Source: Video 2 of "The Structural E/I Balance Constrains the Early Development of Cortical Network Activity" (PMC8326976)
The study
The authors grow networks from dissociated dorsal cortex of E16 rat embryos, which yields almost only glutamatergic projection neurons. They add set proportions of GABAergic interneurons from the medial ganglionic eminence of E14 VGAT-Venus rat embryos, then follow cell numbers, synaptic currents and spontaneous activity for four weeks.

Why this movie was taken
It is an example recording of spontaneous activity in a T05 network (5 interneuron-source cells added per 100 cortical cells, the lowest added proportion) after 28 days in vitro. Companion movies show other proportions and 14 days. Cells are loaded with the calcium dye Fluo-4 AM (brighter when calcium rises), shown in greyscale, single panel, 20x lens, no drug mentioned. Recordings were made at 1 frame per second for 4 min; for analysis each frame was subtracted from the preceding one, and this movie may show such difference images, but that is not stated. The file repeats frames (about 64 distinct), so its playback time is uncertain. No clock or scale bar is visible.

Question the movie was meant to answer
Which cells in the field show calcium changes, when, and how is their activity related in time?

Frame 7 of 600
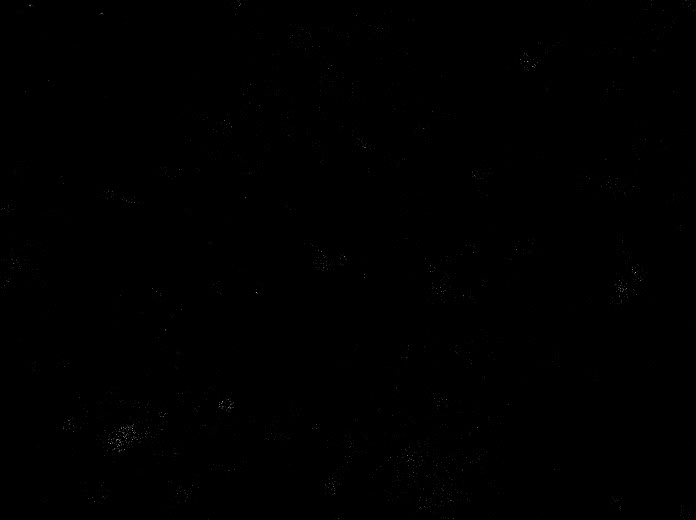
The network here is a four-week-old culture of rat cortical neurons, nearly all glutamatergic projection cells, with a small share of GABAergic interneurons from the medial ganglionic eminence. Projection neurons excite one another through AMPA and NMDA receptors. In cultures of this age, a few spontaneous spikes can therefore recruit the whole population into a burst, which synaptic depression and slow potassium currents then end. By four weeks GABA is normally inhibitory, so interneurons should restrain that recruitment and shape its timing; this culture received the fewest of them. Spikes open voltage-gated calcium channels, and Fluo-4 reports the calcium entering the cell bodies, so it shows bursts well but rarely resolves single spikes at one frame per second. The recording asks which cells fire, and whether they fire together.

At this moment the network appears to be between bursts. No cell body lights up fully; only sparse grains mark scattered soma-sized patches, strongest in a few cells or clusters. The nearly black background and absence of resting dye fluorescence fit a difference image, in which silent cells vanish, so the grains may be photon noise over well-loaded cells rather than small calcium changes. Fluo-4 does not distinguish interneurons from projection neurons, and glia, if present, would load too.

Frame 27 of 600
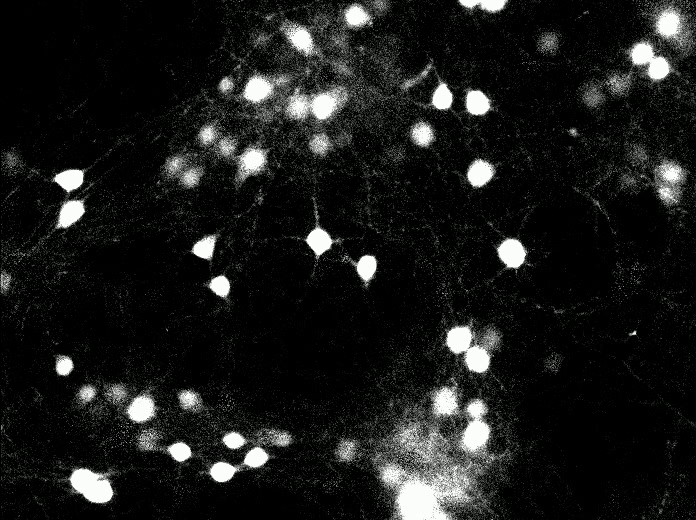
The network fires a population burst. Dozens of neurons across the whole field, silent moments earlier, now show a large calcium rise together, in isolated cells as well as clusters. Dispersed cells responding within at most a few recorded frames fits synaptic recruitment: recurrent glutamate release probably drives each neuron to a train of spikes, opening voltage-gated calcium channels. A glial calcium wave would usually spread more slowly from cell to cell. Several neurons also light up along their proximal dendrites, and fine neurites appear between them, as expected if depolarisation invades the processes too. No starting point or direction of spread is resolved.

The most grainy patches of the previous frame mostly do not coincide with the brightly responding neurons, which supports reading them as noise over well-loaded, non-participating cells, perhaps glia or unresponsive neurons. Hazier cells and clumps may lie out of focus, and saturated cell bodies prevent comparison of burst strength. Inhibition from the few interneurons evidently did not prevent this recruitment.

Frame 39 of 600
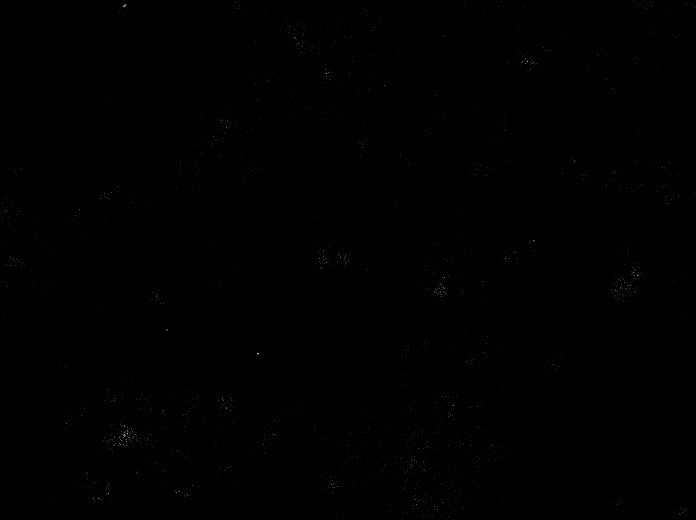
The calcium rise has stopped together in every neuron that took part in the burst, so recruitment was brief. Isolated cells and clusters alike lose their signal, and no group keeps firing strongly enough to show a further rise. Spacing of the distinct images suggests this took only one or two of them, though the playback time is uncertain.

Somatic Fluo-4 signals usually take seconds to decay after a burst, while pumps and sodium-calcium exchange clear the calcium. Saturated cell bodies leaving no residual glow therefore strengthens the difference-image reading: the bright frame marks calcium entry, and falling calcium is clipped to black. These neurons may still hold raised calcium now. Vesicle depletion and calcium-activated potassium currents probably ended the firing, perhaps helped by GABA release, but the movie cannot separate them.

The remaining faint grains again lie mostly away from the bursting neurons, consistent with noise over loaded, non-participating cells.

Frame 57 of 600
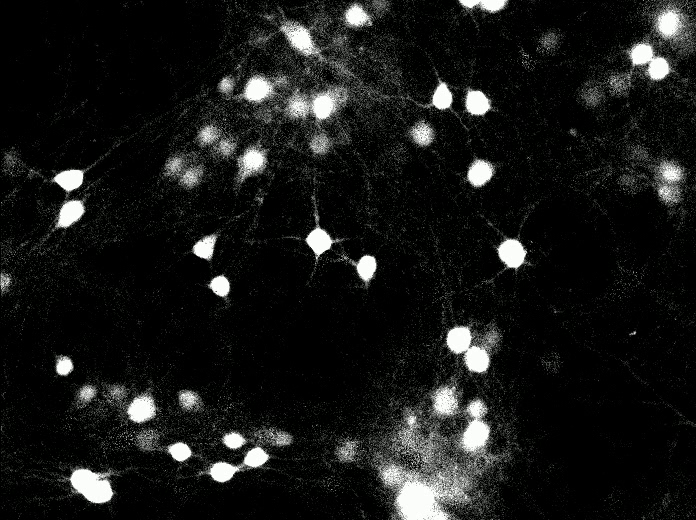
The network fires a second population burst. Neurons that showed no calcium rise in the previous frame, both isolated and clustered, light up together across the field, so a shared recurrent drive again seems to recruit them. The dark interval makes this a new round of calcium entry, not the tail of the first.

Twelve distinct images separate the bursts, about 12 s if each is one of the 1 s samples. Whatever ended the first burst has therefore relaxed enough for recruitment to restart: presynaptic terminals have probably refilled vesicles and afterhyperpolarising potassium currents have decayed. Modelling of disinhibited cortical cultures puts such slow adaptation at 2-8 s (PMC3795681), which fits this wait. Two bursts do not establish a rhythm.

Several neurons again show calcium in their proximal dendrites, including one multipolar cell with four thin processes, as expected if spikes or synaptic depolarisation open dendritic calcium channels. Shape alone cannot identify it as an interneuron. Most strongly grainy patches from the quiet frame again lack a bright responder, consistent with non-participating cells.

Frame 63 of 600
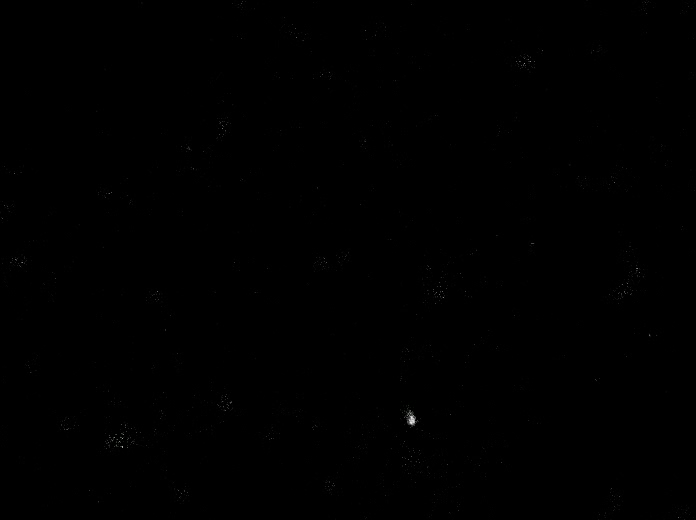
The second burst ends as abruptly as the first: every responding neuron stops gaining calcium together, so the network again falls below the level needed for recurrent excitation to sustain itself. Depressed glutamate release and potassium currents remain the likely brakes. Somatic calcium is probably still falling unseen if these are difference images. The noise grains, nearly absent just after the burst, then return, as expected if fading out-of-focus fluorescence had briefly pushed most differences below zero.

One structure then shows a calcium rise by itself, beside the hazy clump. It also lit up during the burst, and its fixed position argues against drifting debris. It is much smaller than a neuronal soma, so it may be a thick process, a small cell body or part of a glial cell. Its source could be local spiking or calcium released from internal stores. No neighbour visibly follows, so not all calcium activity here is tied to the population burst.

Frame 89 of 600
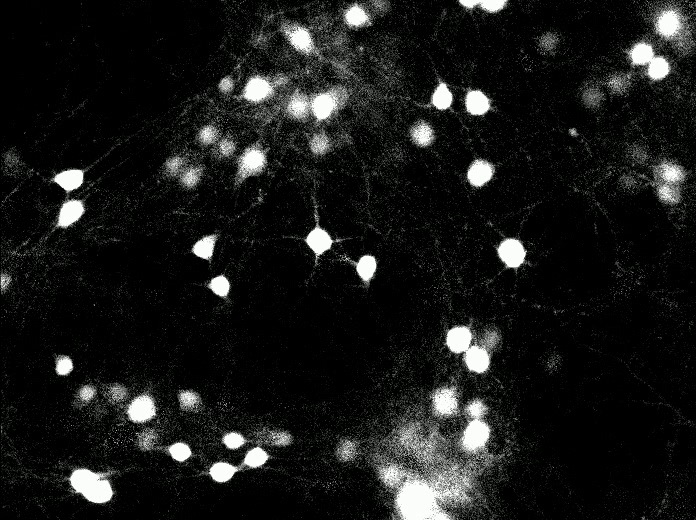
The network fires a third population burst, and the recruitment looks much like before: dispersed and clustered neurons go from silent to strongly rising calcium between successive distinct images, with no partially recruited stage resolved. The multipolar cell with four processes takes part again, so at least some neurons belong to a recurring ensemble. The gap since the second burst is about 13 distinct images, close to the 12 before it, or 12-13 s at one image per second. That hints at a rhythm set by recovery from synaptic depression and afterhyperpolarisation, although two intervals are few.

The small structure that rose alone after the second burst fell silent again, and the population stayed quiet through the following images, so its isolated rise did not immediately trigger this burst. It stood out against the clump's haze in the second burst but not in this one, so its calcium does not follow every burst. A local event in a process or glial cell fits that. Midway through the pause, part of a grainy patch near the lower-left pair of neurons also brightened alone for one image. Whatever spikes started this burst, they were too few or too brief to resolve.

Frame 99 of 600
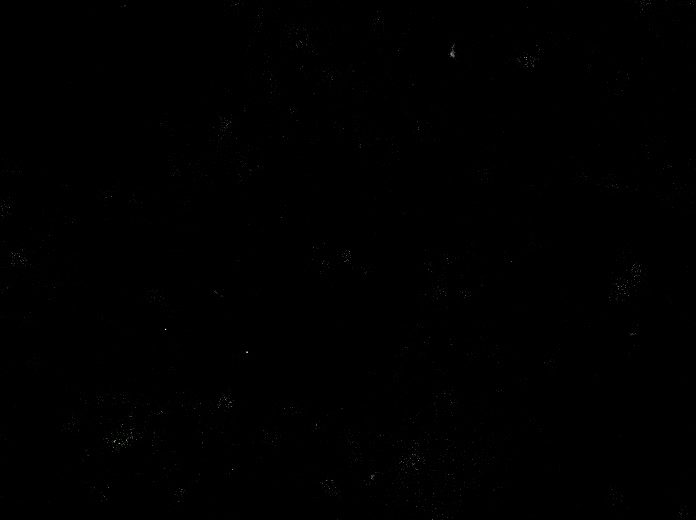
The third population burst is over, and the network is silent again. Every neuron that was gaining calcium, including the multipolar cell, has stopped within about one or two distinct images. No subgroup shows a strong further rise, so excitation is not reverberating in a local cluster. Three similar endings suggest the burst regularly exhausts what sustains it, probably releasable glutamate, while potassium currents build up. The recruited somata may still be clearing calcium, which difference images would hide.

Faint grains persist mainly over patches without bright responders, as expected of noise from loaded, non-participating cells.

Besides these, one small, irregular structure near the upper pair of neurons is faintly brighter by itself. It is too small for a typical soma and had no obvious counterpart in the burst. It could be calcium in a process or glial fragment, or a drifting particle; one image cannot decide. No neighbouring neuron visibly responds.

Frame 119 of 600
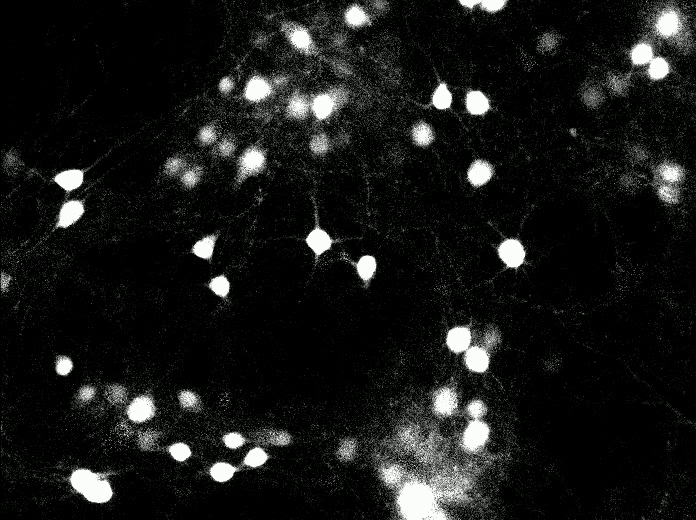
The network fires a fourth population burst, again recruiting dispersed and clustered neurons together with no leading neuron resolved. The intervals between the four bursts are nearly equal, 12, 13 and 12 distinct images, or about 12 s at one image per second, so the earlier hint of a rhythm is stronger. Such regularity would fit a recovery clock: as glutamate release recovers and potassium currents decay, the network becomes excitable enough for a few spontaneous spikes to ignite it. This movie does not test that mechanism.

One image before the burst, the edge of the grainy patch near the lower-left pair brightened alone, and the patch then gained more calcium than in earlier bursts. Its rise overlaps the burst without showing that it started it, since earlier bursts had no such prelude.

The multipolar cell and its neighbour respond again, with calcium rising in their proximal dendrites; another isolated neuron shows several fine radiating processes. Recruitment therefore reaches largely the same ensemble. The small irregular structure near the upper pair shows no signal now. It did not visibly join this burst, which leaves a brief local calcium event or a drifting particle possible.

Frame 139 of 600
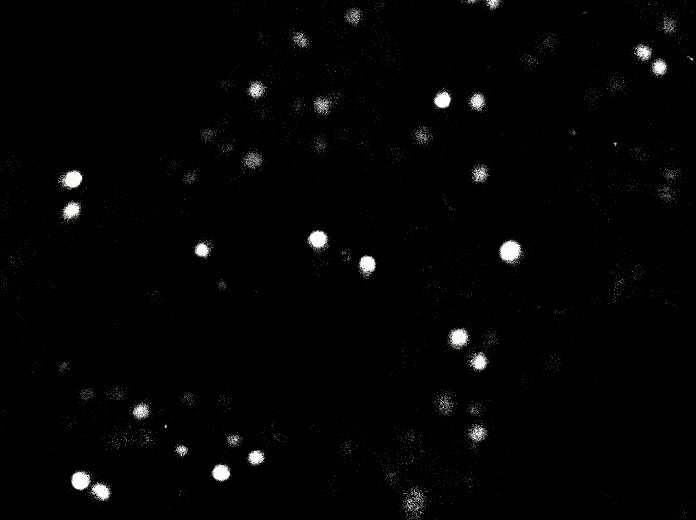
The network has just fired a fifth population burst, and the neurons' calcium signal has now retreated to the cell bodies as its tail. In the preceding image somata, dendrites and the clump's haze rose together, only seven distinct images (about 7 s) after the fourth burst. Earlier gaps were 12 or 13, so the recovery clock is not strict. The rise spans two images, so this burst probably began late in a sampling interval.

Now processes and haze have nearly vanished, yet many neurons keep a rounded spot within the soma, even where the soma looked angular or tapered. In a difference image, this fits calcium still diffusing deep into the soma and nucleus while dendrites already clear theirs through more pump-bearing membrane per volume. In hippocampal neurons the nuclear envelope adds no measurable delay (PMC1950097), so diffusion distance would set any lag; slow clearance from a thick soma could look similar.

The tail also differs between neurons: the multipolar cell and its neighbour remain strong, while others are almost dark, perhaps through unequal firing, dye load or focus. Just after the fourth burst, a branched structure below the left pair brightened for one image, possibly glial.

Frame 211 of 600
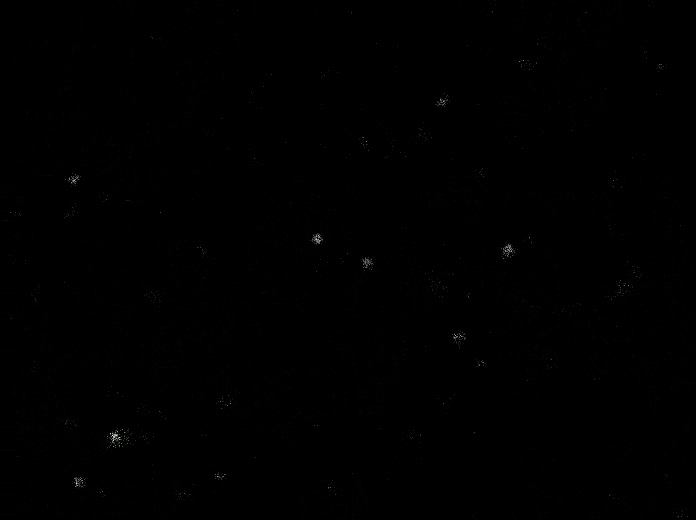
The network has just fired: this dim image directly follows a population burst, the second since the previous note. The first of the two came 17 distinct images (about 17 s) after the fifth burst, the longest gap so far, and the next 12 images later. Both recruited the same dispersed and clustered neurons with their dendrites, and the first left a soma-only tail in the next image, as the fifth burst did.

The central pair of neurons and several other recruited somata now carry only faint grains, while processes and neuropil are dark. Calcium there has probably just stopped rising, with slow entry into the deep soma or nucleus almost balancing clearance; photon noise over still-bright cells could add to it. The strongest patch, near the lower-left pair, was only hazy in the burst, so it may be another well-loaded cell or a weak local event.

The intervals so far run 12, 13, 12, 7, 17 and 12 s at one image per second. Bursting therefore keeps a typical period near 12 s without being clocklike, as expected if recovered synapses still need enough chance spikes for ignition.

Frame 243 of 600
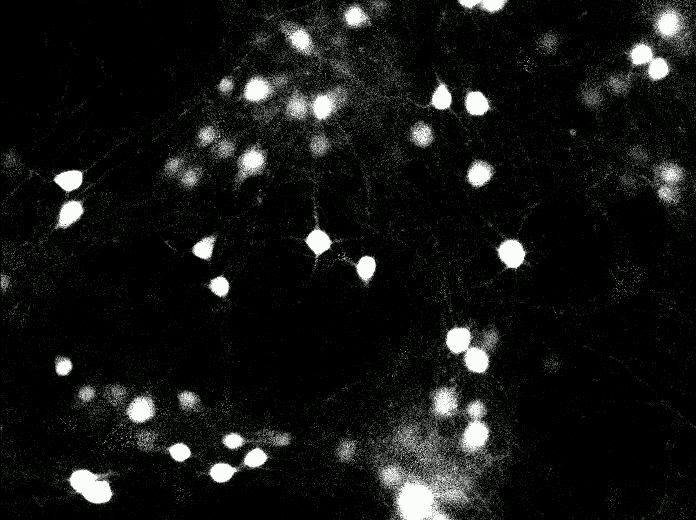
The network fires its eighth population burst. Dispersed and clustered neurons gain calcium together, and their proximal dendrites and the haze of the clump light up too, which marks fresh calcium entry rather than a somatic tail. The population was quiet until the image before, so recurrent excitation again recruits it within one sampling step, with no leader resolved. This burst comes 14 distinct images, about 14 s, after the last, within the range already seen.

The cells that carried faint grains in the previous frame, including the multipolar cell, its neighbour and the isolated neuron with radiating processes, now respond strongly. Their grains vanished in the image after that frame and weak noise returned only several seconds later, so they were the end of the last burst's somatic calcium rise, followed by clearance. Noise over steady, well-loaded nuclei should not have disappeared.

The strong patch near the lower-left pair remains without a bright responder, so it is probably a non-participating cell. Burst signals in processes and neuropil are about two thirds of those in the first burst. Weaker firing, dye loss or a focus change could each cause that.

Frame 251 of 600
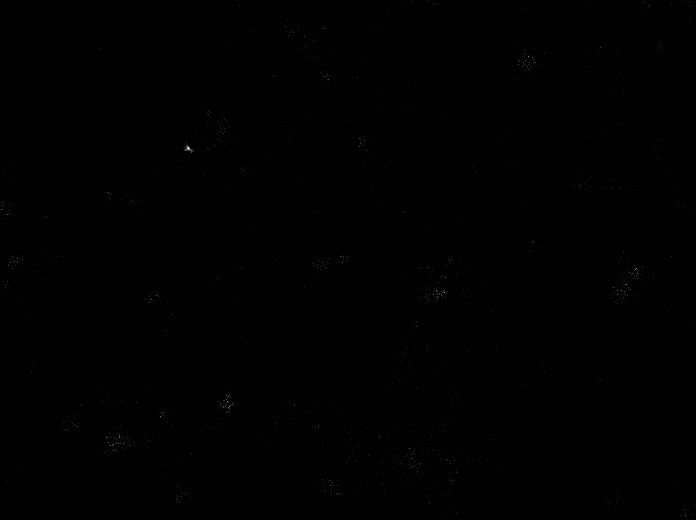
The network has stopped its latest burst and stays quiet. Every recruited neuron ceases to gain calcium by the next distinct image, in its processes as well as its soma, and none restarts afterwards. As after the earlier bursts, recurrent excitation has probably failed through depressed glutamate release and potassium currents.

The multipolar cell, its neighbour and the other responders leave no rounded somatic signal, so the earlier soma-only image does not follow every burst. It may depend on how late in a sampling interval the burst fires: a late onset would leave nuclear calcium still rising in the next difference.

Several grainy patches, including the one near the lower-left pair, persist through burst and silence alike, strengthening their reading as loaded, non-participating cells. Small bright specks appear at different places in successive quiet images, and the latest, beside the upper-left cluster, matches no responding soma. Drifting particles would explain these. The irregular structure seen after the third burst fits that less well, because a speck lit at almost the same place just after the first burst; it may be a local event in a process.

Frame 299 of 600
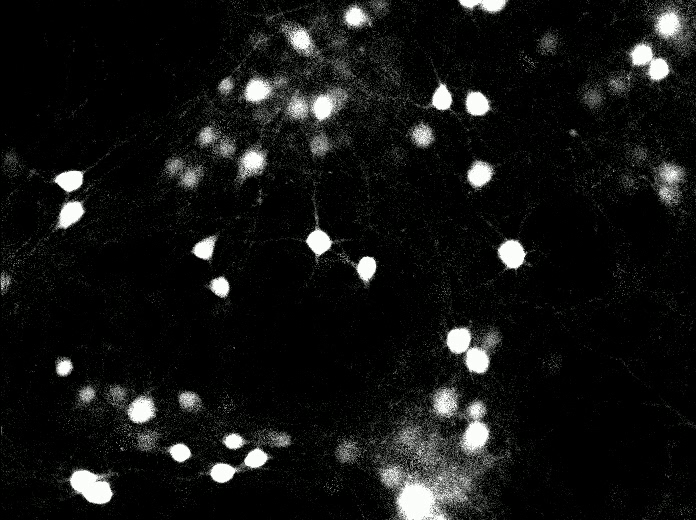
The network fires its tenth population burst from an almost silent state. The multipolar cell, its neighbour, the isolated neuron with radiating processes and the dispersed clusters all gain calcium together, again with proximal dendrites lighting up, so recurrent glutamatergic drive probably recruits largely the same ensemble. The persistent grainy patches still lack bright responders.

A ninth burst came midway through the interval, 11 distinct images after the eighth, and this one follows it by another 11. Bursting therefore continues at about 11 s per cycle, with no cycle skipped.

In the image after the ninth burst, a branched structure below the left pair and a short rod between the tapered upper neuron and the upper pair brightened alone. Both sit where they were seen before: the branched shape just after the fourth burst, the rod with the same outline during the first. Recurrence in place argues against drifting material and favours fixed cell processes. Glial processes that raise calcium a second or so after neurons release glutamate are likely candidates, since astrocytes respond to neuronal glutamate (PMC5776105), but neuronal processes are not excluded. Neither visibly recruited nearby neurons.

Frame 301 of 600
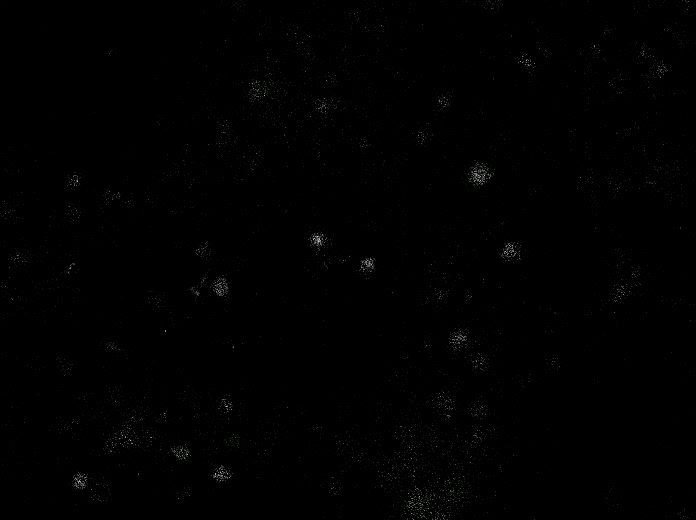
The burst is over within one distinct image: the network has stopped driving calcium into its neurons, and their dendrites are dark again. Many recruited somata are not fully dark, though. The multipolar cell, its neighbour, the neuron with radiating processes and the stacked pair beyond them keep faint grains centred on the cell body. Somatic calcium there is probably near its peak, with slow entry into the nucleus almost balancing clearance, while the thin dendrites are already clearing theirs. Photon noise over these still-bright cells could look the same.

This weak somatic signal follows a burst directly, as did the similar grains after the seventh burst. Other recruited neurons, such as the left pair, are nearly dark, so the balance differs between cells, perhaps through firing, dye load or focus. The outcome also differs from the darker ending of the eighth burst, as expected if bursts fall at different points within the sampling interval.

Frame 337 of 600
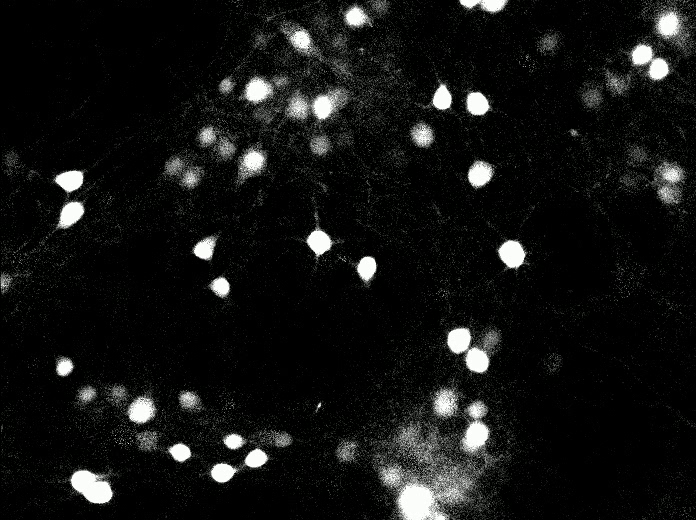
The network fires its eleventh population burst after a quiet pause. The multipolar cell, its neighbour, the neuron with radiating processes and the clusters gain calcium together from near darkness. No neuron showed a clear rise in the last quiet image, so the igniting spikes were again too few or too brief to resolve. The left pair, nearly dark just after the last burst, responds strongly again, so that darkness did not mean it had dropped out of the ensemble.

The residual somatic grains vanished within about one distinct image, which favours the brief tail of a somatic or nuclear calcium rise, then clearance, over steady noise. Faint noise returned later as calcium levelled off. About 6 s before the burst the neighbour of the multipolar cell brightened weakly by itself for one image; no other soma followed, so it may have fired a few spikes that failed to ignite the network.

The pause lasted 15 distinct images, about 15 s, against 11 for the two before and 17 for the longest. The timing therefore varies moderately around 12 s, as expected if recovery sets a minimum wait and chance spikes provide ignition. The persistent patches still lack bright responders.

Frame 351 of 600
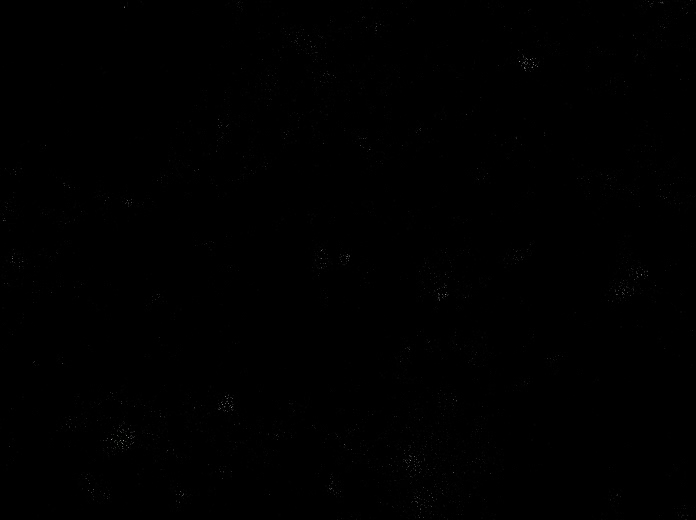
The network has ended this burst within one or two distinct images and is quiet again. No recruited neuron is still gaining calcium, in its soma or its dendrites, so recurrent excitation has again fallen below what sustains firing, probably through depleted glutamate release and potassium currents. Calcium clearance in these cells would be clipped to black.

Unlike the previous burst, this one leaves no clear grains centred on the somata of the multipolar cell, its neighbour or the stacked pair beyond them. That fits sampling at a later point in the decay, when nuclear calcium is already falling too.

The remaining grains mark other places: just below the multipolar cell, between it and its neighbour, and in several patches farther away. Most of these were similarly grainy during the burst, so their calcium appears indifferent to network firing, as expected of loaded glia or unresponsive cells. Because two lie so close to the central pair, faint grains near these neurons are weak evidence for residual calcium.

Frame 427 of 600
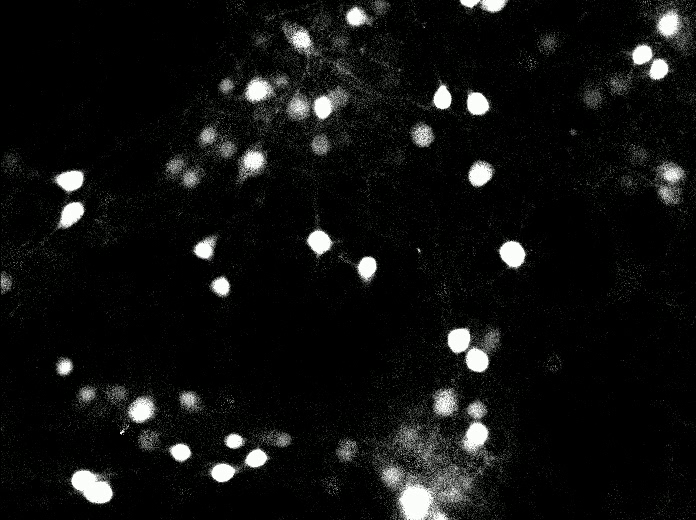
The network fires its fourteenth population burst; the twelfth and thirteenth also came since the previous note, at intervals of 13, 11 and 12 distinct images (about the same in seconds). The same neurons respond, including the multipolar cell, its neighbour, the clusters and the left pair. Signal in processes and neuropil is now about half that of the first burst, part of a gradual decline, so faint dendrites and bright cores inside dimmer outlines need not mark a special stage. Weaker bursts, dye loss or focus could explain it.

The patch near the lower-left pair gave its strongest response around the thirteenth burst. It began rising one or two images before the neurons, kept rising through their two-image burst, and was still rising alone one image after they stopped. Its usual grains then nearly disappeared until now, about 10 s, so its calcium is probably still falling; recruited somata recover theirs in about 5 s. Slow kinetics and a shape wider than most somata favour an astrocyte, though a neuron or clump is possible. It does not respond comparably to the present burst, and one coincidence cannot show that it triggered the earlier one.

The rod near the upper pair reappeared, with the same outline, one image after the twelfth burst.

